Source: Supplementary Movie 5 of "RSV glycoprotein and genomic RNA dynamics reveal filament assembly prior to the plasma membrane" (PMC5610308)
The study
The authors label the RSV G glycoprotein in live infected cells with a fluorescent lectin, soybean agglutinin (SBA), and the viral genomic RNA with fluorescent RNA probes (MTRIPs), to follow how virus particles, which can be spherical or filamentous, are assembled.

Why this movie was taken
To follow glycoprotein and genome together in the same live cell. Vero cells were infected with RSV strain A2 (12 h before labelling according to the movie description and figure legend; the main text says 16 h). Cy3B MTRIPs (30 nM) against genomic RNA were delivered through streptolysin O pores; after membrane recovery SBA-488 was added and left 1 h to internalize. No drug treatment is described for this movie. Three panels show the same field: left, genomic RNA (red); middle, RSV G (green); right, merge (overlap yellow). The movie description says 10 Hz, played in real time; the matching figure legend says 4.3 Hz, so the exact interval is uncertain. No clock or scale bar is visible in the frames supplied.

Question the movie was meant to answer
Where is viral genomic RNA relative to RSV G-labelled structures, and does either distribution change over time?

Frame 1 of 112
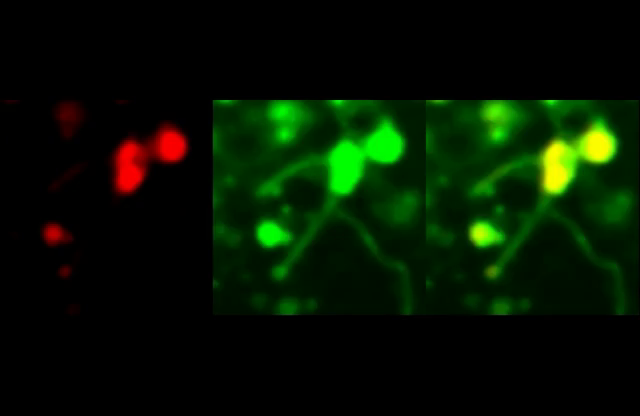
The Vero cell here is making RSV, and at this moment much of its detectable genomic RNA sits in the same places as large G-rich bodies. RSV copies its negative-sense genome in the cytoplasm, where N protein wraps it into ribonucleoprotein. G takes a separate route, gaining dense O-linked sugars in the Golgi on its way to the surface. Assembly must bring the two together, either at the plasma membrane or earlier on internal membranes.

SBA binds terminal GalNAc on G, and perhaps on some host glycoproteins. Because it was added outside and left to internalize, some of its signal probably marks G retrieved from the surface into endosomes. The MTRIPs report the genome.

Thin SBA-positive tubules or filaments run from the central body and bend across the cytoplasm. They carry far less genome signal than the bodies: one shows a faint RNA streak, another an RNA spot at its tip, and the long curved one no evident RNA. Several smaller G structures also lack clear RNA, so G membranes do not always hold genome. The largest bodies are saturated, so overlap there cannot separate RNA inside a membrane compartment from RNA docked on it. The movie can test whether these carriers move, fuse or exchange genome; one frame cannot.

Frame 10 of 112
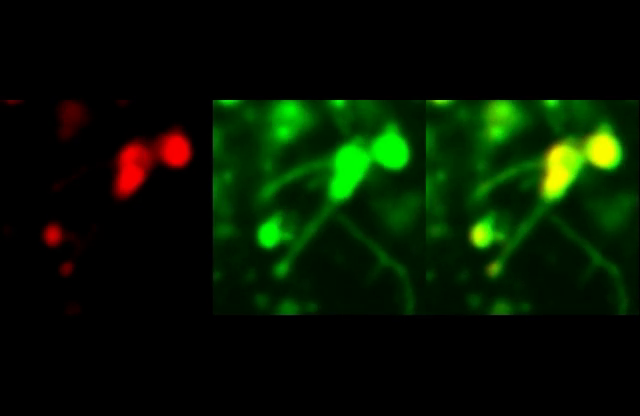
The G-bearing membranes are being pulled and bent within about one to two seconds, and the genome moves with them. The central body lengthens and narrows toward the straight tubule at its base, and its RNA lobes stretch the same way, so genome and G behave as one mechanical unit. The RNA spot also stays at that tubule's tip. Slight RNA-G edge offsets could come from motion between channel exposures.

The long curved tubule changes most: its wavy shaft straightens and a short side arm appears at its bend. Motors pulling membrane along crossing microtubules would probably do this. The side arm may be a true branch or two filaments crossing, and it would not decide between a membrane tubule and a virion, because branched RSV filaments are known from cryo-electron microscopy (PMC6116276). The tubule's near end fades, leaving a gap, then reappears beside the straight tubule, so my earlier statement that it runs from the central body is uncertain; focus or detachment could explain this. The forked left tubule straightens as its faint RNA streak dims, but no genome transfer is evident.

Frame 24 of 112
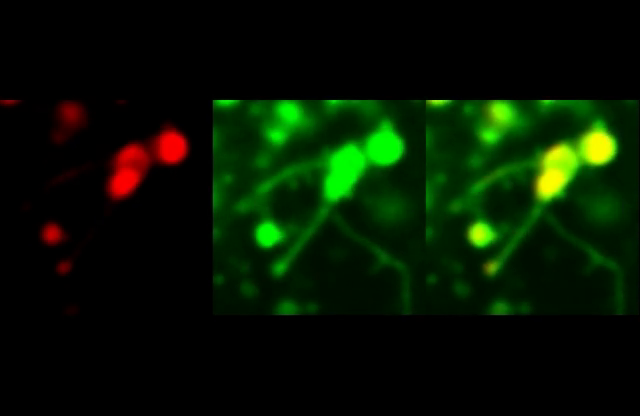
The genome and G stay mechanically coupled while the large bodies change shape over one to three seconds. The neighbouring oval body rounds up and shifts, and its RNA rounds with it. The central body's RNA sorts into a bright lower lobe and a dimmer upper one, while its G outline stays continuous. This is probably two abutting compartments or RNP clusters turning relative to each other; no fission is evident. A faint RNA bridge to the neighbour persists without visible transfer.

Faint RNA now lies along much of the straight tubule as well as at its tip, and the left tubule's streak is visible again, so its earlier dimming was probably focus or flicker rather than loss. Thus some filaments carry sparse genome along their length, inside or docked outside. A separate G-rich body beyond the left tubule also brightens in RNA, although nothing visibly joins it to the others; a shift in focus would do this, which is a caution against reading every brightening as transfer.

The long tubule still shows no RNA. Its side arm persists as its bend sharpens, so it could be a true branch. The small left body's side projection shortens into a bump, perhaps by retraction.

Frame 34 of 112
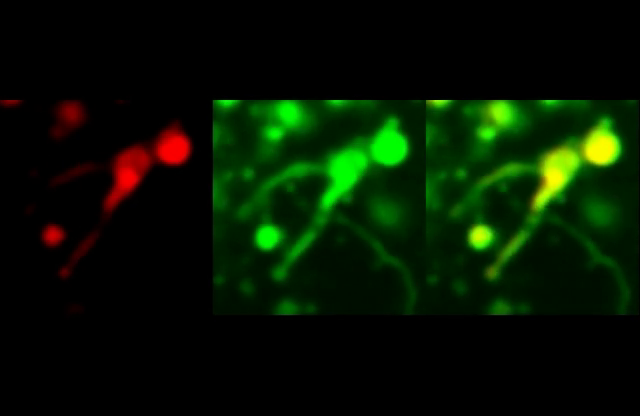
Genome and membrane are being redistributed from the central compartment into its tubules. Its lower lobe first draws out into a taper. Then, within three or four frames (under half a second, or under a second at the slower rate), the outer half of the straight tubule brightens almost all at once: its RNA rises about two and a half times and its G by about a quarter, while its tip stays put. In the same moment the two large bodies together lose several percent of their RNA, the left tubule's RNA doubles, and the old tip spot dims slightly. Loss in the bodies matched by gain in both arms suggests contents moving outward on shared membrane, and the dimming tip argues against a uniform focus change, although a tilt of the whole structure could contribute. A motor pulling on the membrane, or tension squeezing the lobe, would probably drive this.

An RNA-poor neck, still spanned by G, now separates the taper from the filled segment. No packet is seen crossing it, so the route of the RNA is inferred, and no scission is shown.

This is the first good evidence here for genome transfer between G structures. The small left body has absorbed its bump and become round. The long tubule's side arm shrinks to a nub as its bend relaxes, making the branch interpretation less secure.

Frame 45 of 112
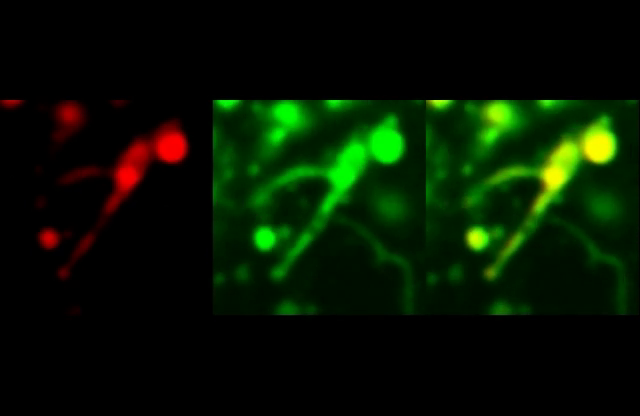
The central compartment is being stretched between its tubules and its upper lobe, while the rapid filling seen earlier pauses. Over roughly one to three seconds the body narrows and its G outline gains a waist between the lobes, matching the bright and dim RNA domains. This strengthens the idea of two joined or abutting compartments, but neither separates.

The left tubule now meets the bright lobe, which is drawn out toward it, and its faint RNA streak reaches almost to the junction. Tension on a shared membrane would probably do this, although overlap without continuity remains possible.

In the straight tubule, the taper thins and the RNA-poor neck persists. The neck holds its place for most of this time, then begins to slip toward the tip in the last few frames, while the tip itself stays still. The RNPs are therefore held in separate domains that may travel as units rather than streaming freely. Beside the small left body, a G projection reappears and ends as a nearby dot with faint RNA, so my claim that its bump was absorbed was premature; budding is unproven. The long tubule bends more sharply, still without detectable genome.

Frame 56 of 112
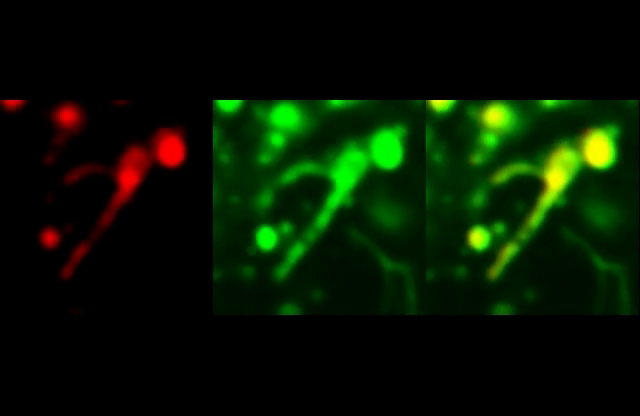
The straight tubule's genome domains slide toward its tip. The RNA-poor neck, its matching dip in G and the RNA segment beyond it all move tipward together, by roughly an eighth of the tubule's length in about one to two and a half seconds, while the tip stays fixed. The distal RNA is pressed into a shorter, brighter segment against the tip spot, and RNA from the central body's taper reaches farther down the shaft behind the neck. Both labels shift in parallel, so this is real movement of membrane and RNPs along the tubule, not a focus change. Microtubule motors probably pull it, although nothing here reports them.

A second genome-bearing filament appears on the separate G-rich body beyond the left tubule: within about half a second to one and a half seconds a knob carrying both G and RNA becomes visible at the end of a faint stalk. It may have extended, but a hazy G tail was there before and the body is also brightening, so coming into focus is possible.

The left tubule keeps its RNA and its contact with the lobe, but a gap now isolates a G-positive dot beyond its far end. Scission or retraction is possible, as is part of it leaving focus. The long tubule, still without detectable genome, regains a longer side arm, reviving the branch interpretation. The neighbouring body's RNA-poor G knob swings around its edge without visibly detaching.

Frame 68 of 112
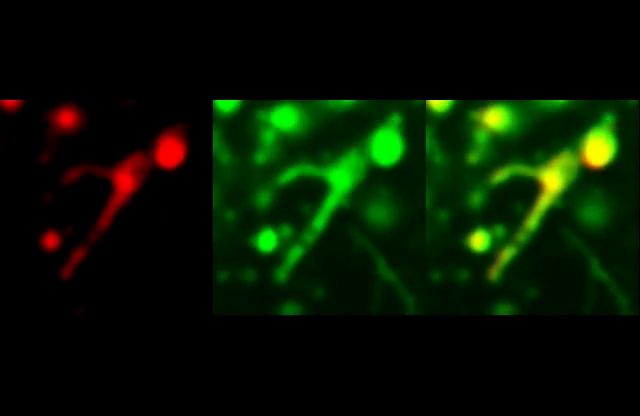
The central compartment is reorganising into a junction where genome-bearing membranes meet. Over about one to three seconds, its upper lobe narrows and loses more than a third of its RNA and about a third of its G signal, while the lower lobe becomes a node joining both tubules. RNA now runs from this node into the left tubule, strengthening the case for shared membrane. The proximal straight tubule also fills with RNA. Membrane and RNPs may therefore be drained from the upper lobe under tension, although its fading could also be movement out of focus.

The RNA-poor neck is still present and creeps toward the tip, more slowly than before, so the domains on either side of it approach the tip without merging into a continuous genome stream.

On the separate body beyond the left tubule, the stalk stays joined and carries both labels along its length, ending in its knob; genome in a G-positive filament is thus not peculiar to the central junction.

The neighbouring body's knob extends into a short stalk and now carries faint RNA, so it is not purely a G structure; it remains attached. The long tubule straightens and its side arm shrinks to a nub, again without detectable genome, so the branch remains unproven.

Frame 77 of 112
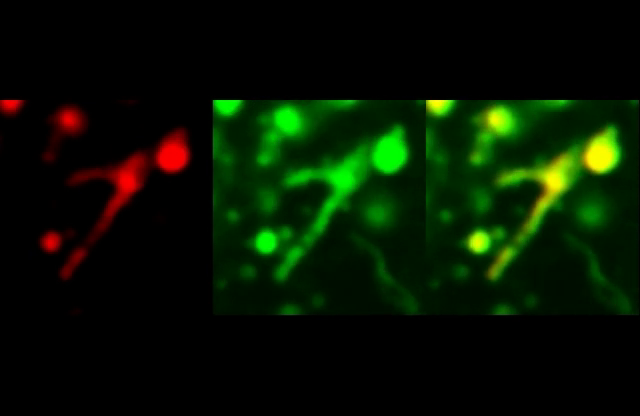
The three-way junction now holds together while its arms flex, and the drainage of the upper lobe that I proposed last time does not clearly progress. The upper lobe narrows further into a wedge but keeps its RNA and G, so reshaping or a focus change explains its earlier dimming at least as well as loss of contents.

The left tubule flattens from an arch into a nearly straight arm while its RNA stays continuous with the node. Membrane and genome bending together supports a shared carrier, probably under shifting motor tension.

In the straight tubule, the RNA-poor neck and distal RNA segment persist, so RNPs are probably held in domains rather than mixing freely.

The neighbouring body rounds up as its stalk settles into a broader-based cone that now carries clearer RNA, arguing against imminent budding. The long tubule bends into an S, still without detectable genome, and its side nub is no longer distinct, weakening the branch interpretation.

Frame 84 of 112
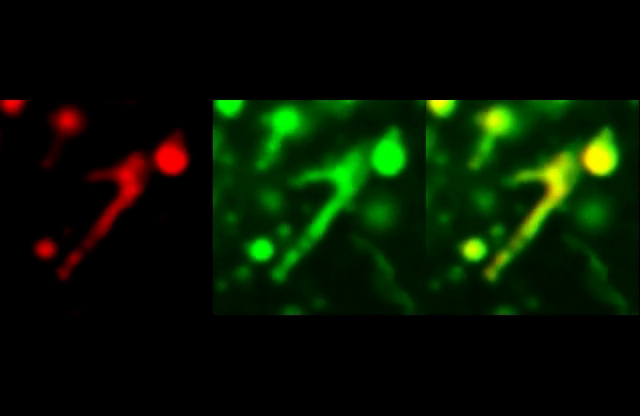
The three-way junction is now redistributing membrane and genome from its left arm and node into the straight tubule. Over roughly one to two seconds the left tubule thins from its free end inward. Its RNA pulls back toward the node while a faint G-positive tip remains, so RNPs may be withdrawing along the membrane, although a tip tilting out of focus would also dim it.

Meanwhile the node becomes less compact, and the proximal straight tubule thickens and gains both G and RNA, repeating the earlier filling episode. This fits contents shifting within a shared carrier under tension, but does not prove a net transfer. The genome-rich segment reaches farther down the shaft, yet a weaker stretch still precedes the distal RNA, which breaks into smaller spots while the tip barely moves.

The small left body moves away from its neighbouring G dot, opening a clear gap. They may have separated, or were never joined. The long tubule still lacks detectable genome.

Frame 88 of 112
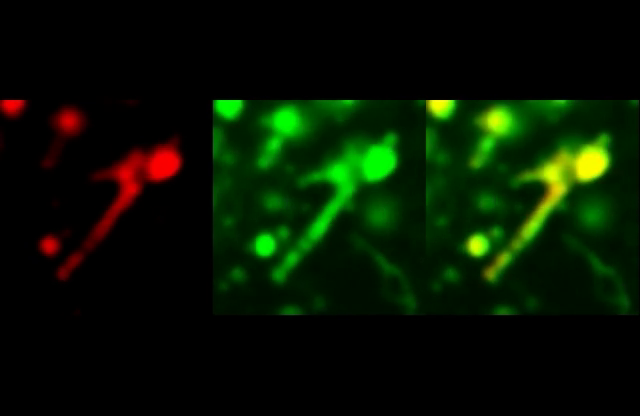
The neighbouring genome-rich body is drawn against the three-way junction, carrying G and RNA together. It barely moves at first, then within about half a second or less it shifts, elongates toward the junction and closes most of the gap. Its trailing cone narrows into a thin stalk with a G-positive knob and less RNA, as if tethered behind while the body is pulled forward. A motor or a shortening membrane link could do this. The contact could precede fusion, but the body keeps its own outline and neither label visibly pours across; its saturated glow also makes the RNA bridge hard to judge.

The junction's RNA spreads out further. In the straight tubule the distal spots rejoin into a short streak while the weak neck persists, so their break-up was reversible. The small left body drifts back toward its G dot, so the gap I noted was not lasting separation. The long tubule opens into a fork or loop toward its far end, still without detectable genome, which again suggests branching or two crossing filaments.

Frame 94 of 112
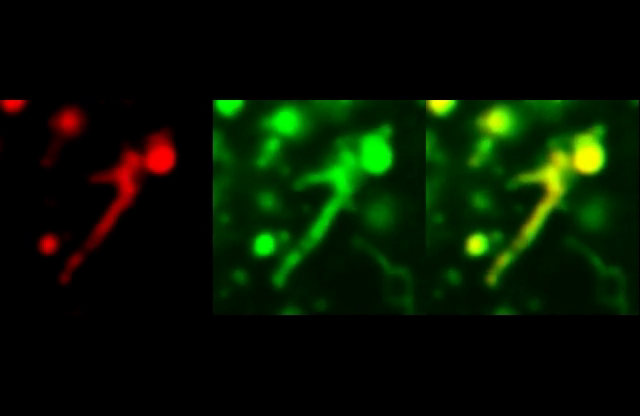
The genome-rich neighbouring body pivots against the three-way junction without fusing. Over roughly half a second to one and a half seconds, its stalk first swings upright and the body turns with it. The stalk's base then broadens into a G-rich cap carrying weaker RNA, while the densest RNA rounds up beneath it. Part of this compartment's membrane therefore holds much less genome, probably because its RNPs are clustered or excluded from the cap, although rotation of an uneven body could look the same. The body still touches the upper lobe but keeps its own outline, and the junction does not brighten, so the pull I described last time led to docking or chance contact rather than visible content mixing.

The junction's arms slim slightly and the straight tubule bows near the node. Its distal RNA again resolves into a segment and a tip spot beyond the persistent neck, showing that this pattern fluctuates. The long tubule's far-end loop or fork persists, still without detectable genome.

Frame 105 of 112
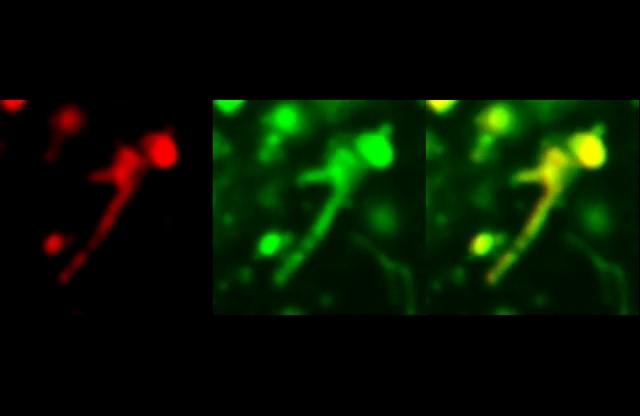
The three-way junction appears to take membrane and genome back from the base of the straight tubule, the reverse of the filling I described earlier. Over roughly one to three seconds, the straight shaft loses about a quarter of its RNA and slims in both labels, while the upper lobe and the root of the left arm broaden and the left arm regains RNA. The densest RNA ends beside that arm. The two arms have now traded contents in opposite senses twice, which fits material shifting with tension in a shared carrier; a tilt of the junction could contribute. The tipward slide of the neck has also stopped, and its G dip shifts slightly back toward the junction.

A brief swelling forms partway along the straight tubule and then flattens as the shaft bows. Its distal RNA draws into a short streak beyond the persistent neck.

The neighbouring body turns oval and shifts slightly away, and its RNA bridge, briefly stronger, weakens again, which further favours transient contact over fusion. The small left body stretches toward its G dot and touches it again, without clear RNA transfer. The long tubule's loop narrows into two nearly parallel strands, still without detectable genome.

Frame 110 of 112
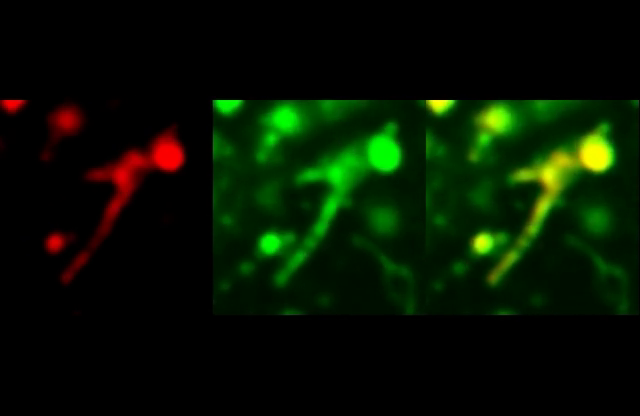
The three-way junction reaches back toward the neighbouring genome-rich body, and genome keeps withdrawing from the middle of the straight tubule. Within about half a second to just over a second, the upper lobe leans over and lengthens toward that body. The RNA bridge between them strengthens briefly, then weakens again as the body rounds up and shifts. It keeps its own edge and the junction does not brighten, so this looks like passing contact, perhaps through a short membrane link, without evident fusion or genome transfer. The body's stalk stretches upright, then shortens and tilts while still attached, with faint RNA at its base.

In the straight tubule the genome-rich segment pulls back toward the node, so the dim stretch before the distal streak lengthens, while the left arm gains RNA. The tubule bows near the node as its tip holds nearly still, as if anchored there, and its G becomes slightly beaded. RNPs thus remain held in uneven domains. The small left body rounds up beside its G dot. The long tubule's parallel strands reopen into a loop, still without detectable genome, so branching and crossing filaments both remain possible.

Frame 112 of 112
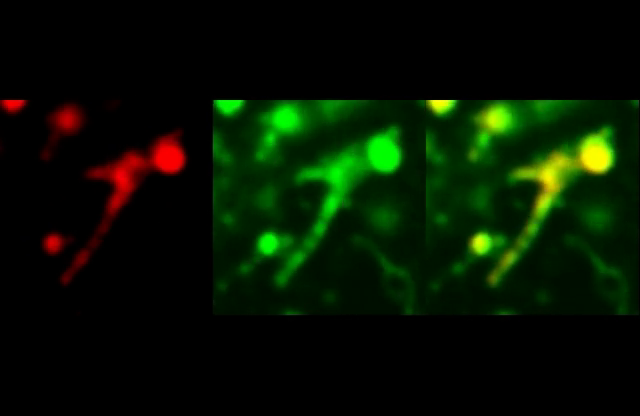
The straight tubule's genome continues its shift back toward the three-way junction over roughly the last quarter to half second. RNA brightens just below the node in two successive steps while the mid-shaft dims, lengthening the RNA-poor stretch before the distal streak. G still spans that stretch, and the tip stays put. RNPs therefore probably slide or cluster within a continuous membrane, although focus could contribute to so small a change.

The RNA bridge to the neighbouring body thins and then recovers, so it fluctuates without leading to fusion. The body keeps its edge.

Across the movie, genome stays with the large G bodies and many of the filaments joined to them, moving and bending with them. Inside the straight tubule its domains first slide toward the tip and later partly withdraw. The long tubule ends without detectable genome, so either G structures can lack it or their RNA is too weak to show here. No fusion, scission or virion release was clearly shown, and whether the RNPs lie inside or on these membranes remains unresolved.

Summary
In this infected Vero cell, viral genome and G glycoprotein share membrane-like carriers that move and bend together. The movie lasts about 11 s at 10 Hz or 26 s at 4.3 Hz; times below give both. At first, genome is concentrated in large G-rich bodies, while the straight tubule holds little RNA beyond a tip spot. By 3.3/7.7 s the central body has tapered; the straight tubule's RNA has risen about two and a half times within a few frames, and the left tubule's has doubled, as the bodies lose a little. An RNA-poor neck then slides along the straight tubule, from just over half-way to under a third of the node-to-tip length measured from the tip, by about 9/21 s, with its dip in G moving alongside. By 6.7/15.6 s the body has become a three-way junction with genome in both arms. The arms then trade contents: the straight tubule fills as the left arm empties near 8.3/19.3 s, and the reverse follows from about 9.5/22 s. The straight tubule still ends with far more genome than it began, so a net redistribution is likely, although focus change could contribute. A separate body also comes to show a stalk carrying both labels. A neighbouring genome-rich body repeatedly touches the junction, without visible fusion.

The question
Partly answered. Genomic RNA lies in or on the large G bodies throughout, and along several G-positive filaments, but is not detected in all: the long tubule shows none (frames 1, 34, 77, 94, 112). Its G is dim and weak RNA is clipped to black here, so a little genome could be missed. Both distributions change within seconds. RNA and G spread from a compact central body into the straight tubule and left arm (frames 1, 34, 77), and much of that persists (frame 112). The RNA-poor neck, where G continues (frames 34, 94), argues against simple bleed-through there. The movie cannot show whether RNA is inside these structures, whether they are virions or membrane tubules, or whether assembly is completed. It follows one field, with saturated bodies and uncertain timing. Nothing in it marks motors or microtubules, but in the paper's companion movies, of other fields, G structures rearrange constantly without nocodazole and hardly move with it. Other work found that nocodazole stops fast RSV RNP transport (PMC9262236).

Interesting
First, the RNA-poor neck and its G dip travel together toward the tip while the tip stays fixed (frames 34, 56, 91). I am confident of this slide, because focus cannot move a pattern along a filament in both labels. Its cause is less certain: RNPs clustered in one membrane tube, or several short filaments sliding end to end. Super-resolution imaging of N, M and G, or correlative electron tomography, could distinguish these.

Second, RNA in the two arms rises together until the junction forms, then changes in opposite directions (frames 34, 77, 84, 105), suggesting one connected store that tension shares between them. Confidence is moderate, because tilt and focus may contribute. Fast volumetric imaging with photoactivated G or N would test flow; two-label imaging before and after nocodazole or actin drugs would test its driving force.

Third, the long G tubule stays without detectable RNA and forms a loop or fork (frames 94, 112). It could be an endosomal tubule, an empty filament, or one whose genome the probe cannot reach or the display hides; branching does not decide, since branched RSV filaments exist (PMC6116276). Staining for M, N and endosomal markers, plus SBA on uninfected cells, would help.

